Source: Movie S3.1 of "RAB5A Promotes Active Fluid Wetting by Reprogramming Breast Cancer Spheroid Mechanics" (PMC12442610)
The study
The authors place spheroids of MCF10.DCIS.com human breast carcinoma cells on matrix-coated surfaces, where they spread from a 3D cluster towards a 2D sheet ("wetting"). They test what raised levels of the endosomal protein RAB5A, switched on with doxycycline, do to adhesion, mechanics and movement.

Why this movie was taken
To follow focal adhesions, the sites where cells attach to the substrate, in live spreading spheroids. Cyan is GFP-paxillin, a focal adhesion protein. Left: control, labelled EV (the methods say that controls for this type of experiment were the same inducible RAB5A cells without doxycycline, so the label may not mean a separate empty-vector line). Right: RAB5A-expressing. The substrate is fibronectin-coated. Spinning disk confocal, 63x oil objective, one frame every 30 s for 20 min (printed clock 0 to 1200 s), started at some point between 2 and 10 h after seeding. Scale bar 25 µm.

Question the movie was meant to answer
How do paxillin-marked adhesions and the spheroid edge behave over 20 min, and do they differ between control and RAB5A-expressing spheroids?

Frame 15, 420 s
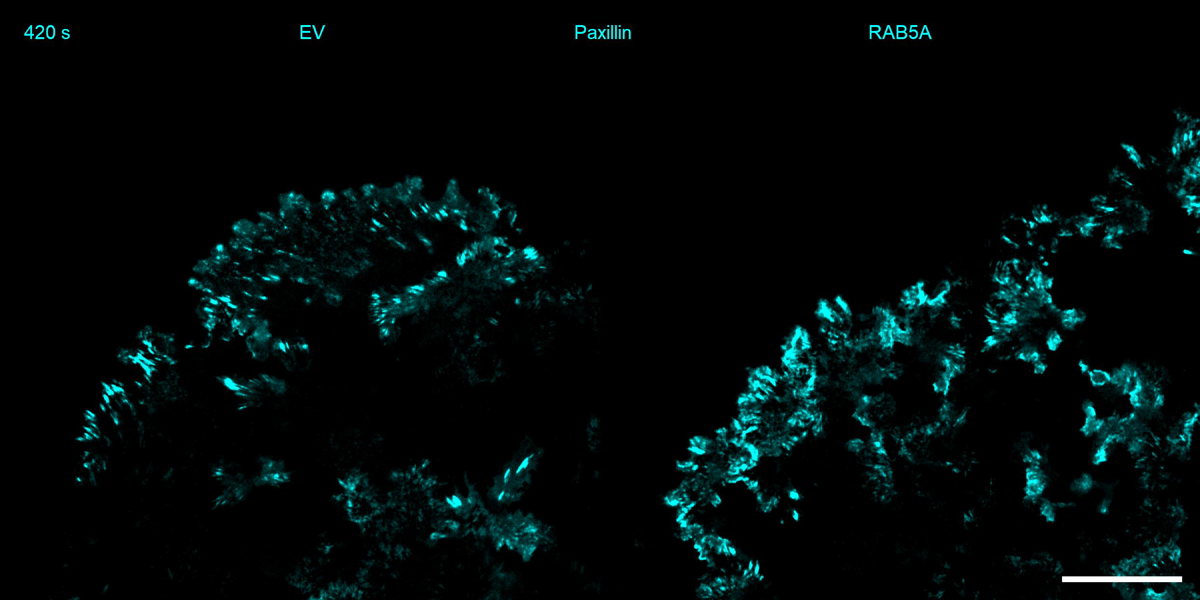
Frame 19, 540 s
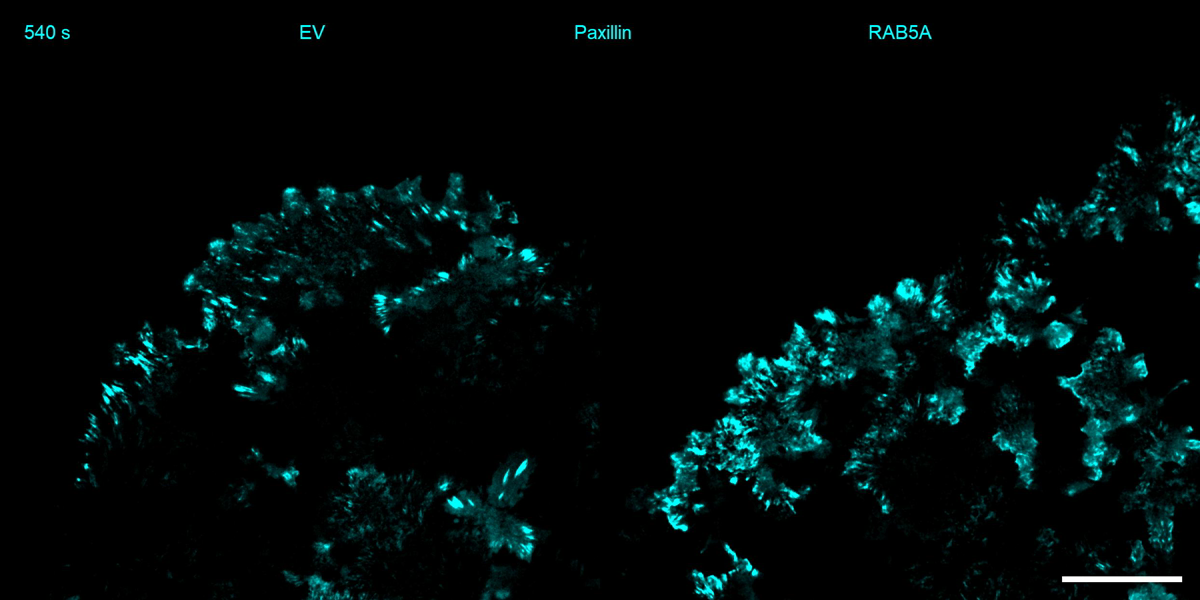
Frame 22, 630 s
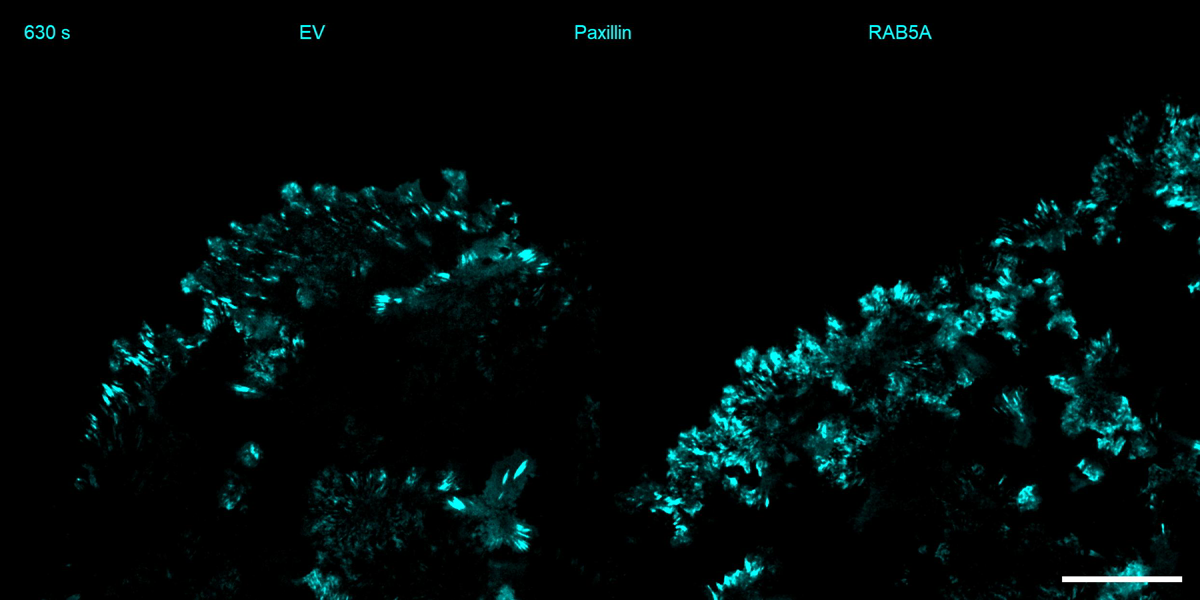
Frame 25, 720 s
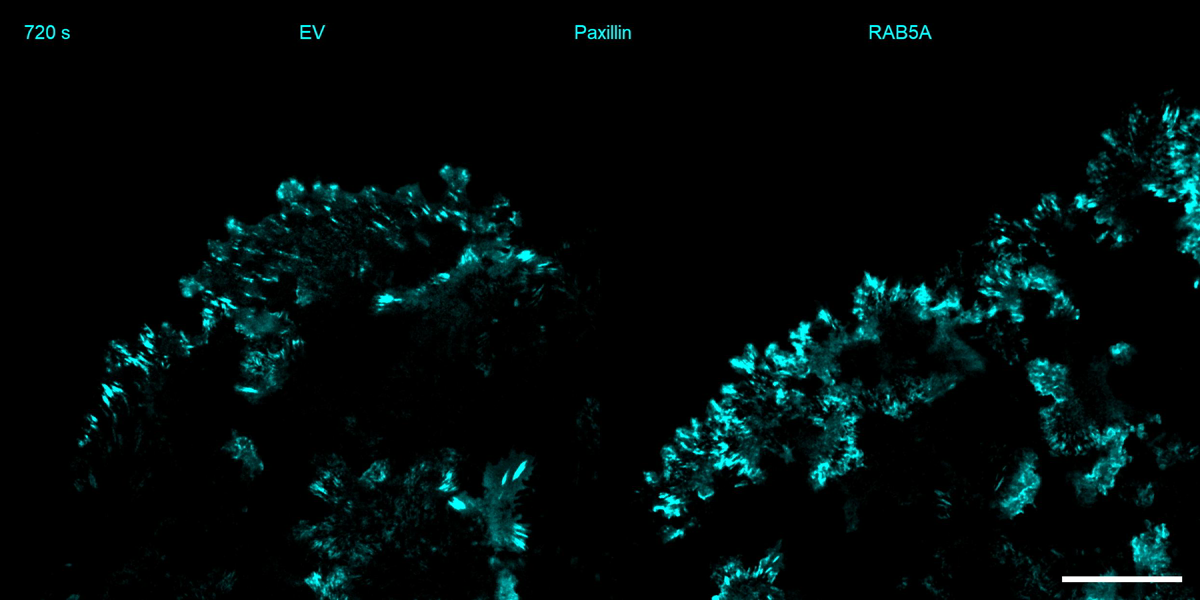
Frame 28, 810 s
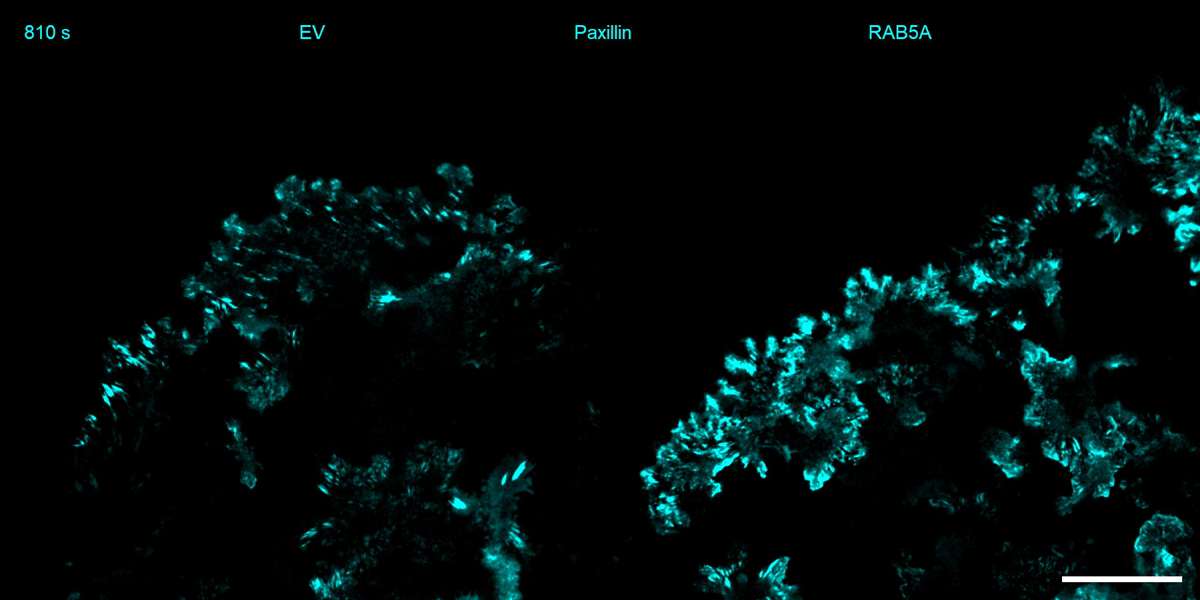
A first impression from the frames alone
The same ground behind the rim seems to empty and refill with paxillin repeatedly, like a slow adhesion cycle. Seen: a paxillin-poor gap about 15-20 µm wide is open behind the crest at roughly 330-420 s. It is largely covered by about 600-630 s, opens again by 720-810 s, refills by about 1050 s and is empty again at 1200 s. The openings overlap but are not identical. The notes describe single clearings; taken together, the openings recur roughly every 6-8 min, while the outer rim advances almost throughout. Inference: this could be a contraction-protrusion cycle of cells behind the front, or a travelling adhesion wave uncoupled from the edge. Three openings in one field cannot establish a period, and vertical lifting could produce the same pattern.

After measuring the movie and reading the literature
Adhesions refill one patch twice; no proven cycle
Behind the spreading rim of one RAB5A spheroid, the three large adhesion-poor holes that were reported are not the same ground reopening, although one smaller patch deeper in did empty and refill twice at about 7-8 min spacing, too few turns in one field to call a cycle.

Cells under a spreading spheroid grip the glass through paxillin-marked adhesions. The first reader saw a hole behind the RAB5A rim open three times and proposed that the same ground cycles every 6-8 min. The tests that would settle this (many spheroids, longer movies, a membrane or interference channel, inhibitors) cannot be run here: there is one RAB5A field, and the other movies opened lack paxillin and are sampled at 10-30 min.

The holes are real, and persist across thresholds. As described, though, they are not the same ground. The first hole was bare before the claimed opening; an arm of paxillin closed it off at 360 s, and it drifted about 11.5 µm toward the rim while shrinking. The second opened nearer the crest, overlapping the first by only 0.10-0.15, while the first hole's ground was full (0.68). Crest ground then stayed sparse to the end, with no refill at 1050 s. None of 999 positions at 10-15 µm follows the reported sequence, though the same rule finds an implanted example.

A wider search did find something. One patch, 1 connected cluster of 21 of 999 positions and about 28 µm behind the edge, was covered at 0, 480 and 930 s and bare near 300, 660 and after 1080 s. Its timing is about two minutes ahead of the report and it emerged from a search over 12 time shifts. The search also found 2 small clusters in the RAB5A interior and none in EV. So repeated emptying happens, but rarely.

It is not shown to be a cycle. Reopening twice or more occurred in 9 of 29 blocks behind the rim, 6 of 31 in the RAB5A interior and 7 of 43 in EV (p=0.38 and 0.16). Intervals run from 4 to 14.5 min and mean autocorrelation is negative at 6-8 min, though its later rise exceeds red noise weakly (p=0.05 and 0.02). These weak results point toward recurrence and are not dismissed.

My reading is inference: irregular footprint rearrangement, with an inner band moving toward the rim at about 4 µm/min and paxillin returning to the patch after 810 s. It may be a follower's hidden lamellipodium (PMC8784505), the front cell's rear adhesions, a ventral wave (PMC3206032) or partly local lifting. Paxillin alone cannot say. The authors report faster adhesion turnover; Figure 3a-b shows the field but not this sequence.

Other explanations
1. True periodic contraction-protrusion cycle, 7-8 min. For: one patch with covered peaks at 0, 480 and 930 s, weak autocorrelation excess. Against: 1 patch only, about two turns, found by a time-shift search; large holes not on the same ground; block intervals 240-870 s; negative mean autocorrelation at 6-8 min. Needs many spheroids, longer movies and inhibitors; cannot be run. About 0.12.
2. Ventral adhesion wave uncoupled from the edge. For: inner band moves about 4 µm/min while texture flow measured 0.2-0.3 µm/min (flow method not validated on a known case, so weak). Against: published adhesive F-actin waves average 1.61±1.06 µm/min; no actin channel. About 0.12.
3. Local vertical lifting of the ventral membrane. For: lifted adhesions would vanish from a confocal plane. Against: holes drift and are closed piece by piece, no global focus dip. Cannot be tested without interference imaging. About 0.1.
4. Bleaching or display scaling. RAB5A mean rises 10.8 to 19.6; cannot empty and refill one patch. About 0.01.

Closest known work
PMC12442610 (source, opened): same field; faster adhesion turnover; no emptying-refilling described.
PMC8784505 (opened, passages): nearest biology; cryptic lamellipodia under the cell in front in migrating MDCK sheets. Could give an advancing inner adhesion band; differs in cells and labels. Left as new: the order of emptying and refilling in one spheroid patch.
PMC3206032 (opened, passages): adhesive F-actin waves with paxillin in single U2OS cells, 1.61±1.06 µm/min; differs in single cells, actin label, slower mean.
PMC5436877 (opened, passages): model of random, persistent and oscillating lamellipodia of melanoma cells on fibronectin; single cells.
PMC10014943 (search opening only): Rac-Rho-paxillin oscillation model; not opened.

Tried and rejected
My first draft said no ground showed three openings; that came from 5 hand-placed boxes and was too strong. The sliding-box search found one patch and the claim was narrowed. Outer-mask distance zones leaked into the interior and are not used. Moving zones: 5-25 µm varied only 0.41-0.65, but 15-25 µm at x820-940 dips near 180 s (0.36), 480 s (0.24) and from 990 s (0.09-0.35), which counts for recurrence at unequal spacing. The tracker lost hole 2 at 720 s. Red-noise nulls with an injected 7-min sine (0.63 v observed 0.38). Threshold scan without output rerun. Other movies too slow.

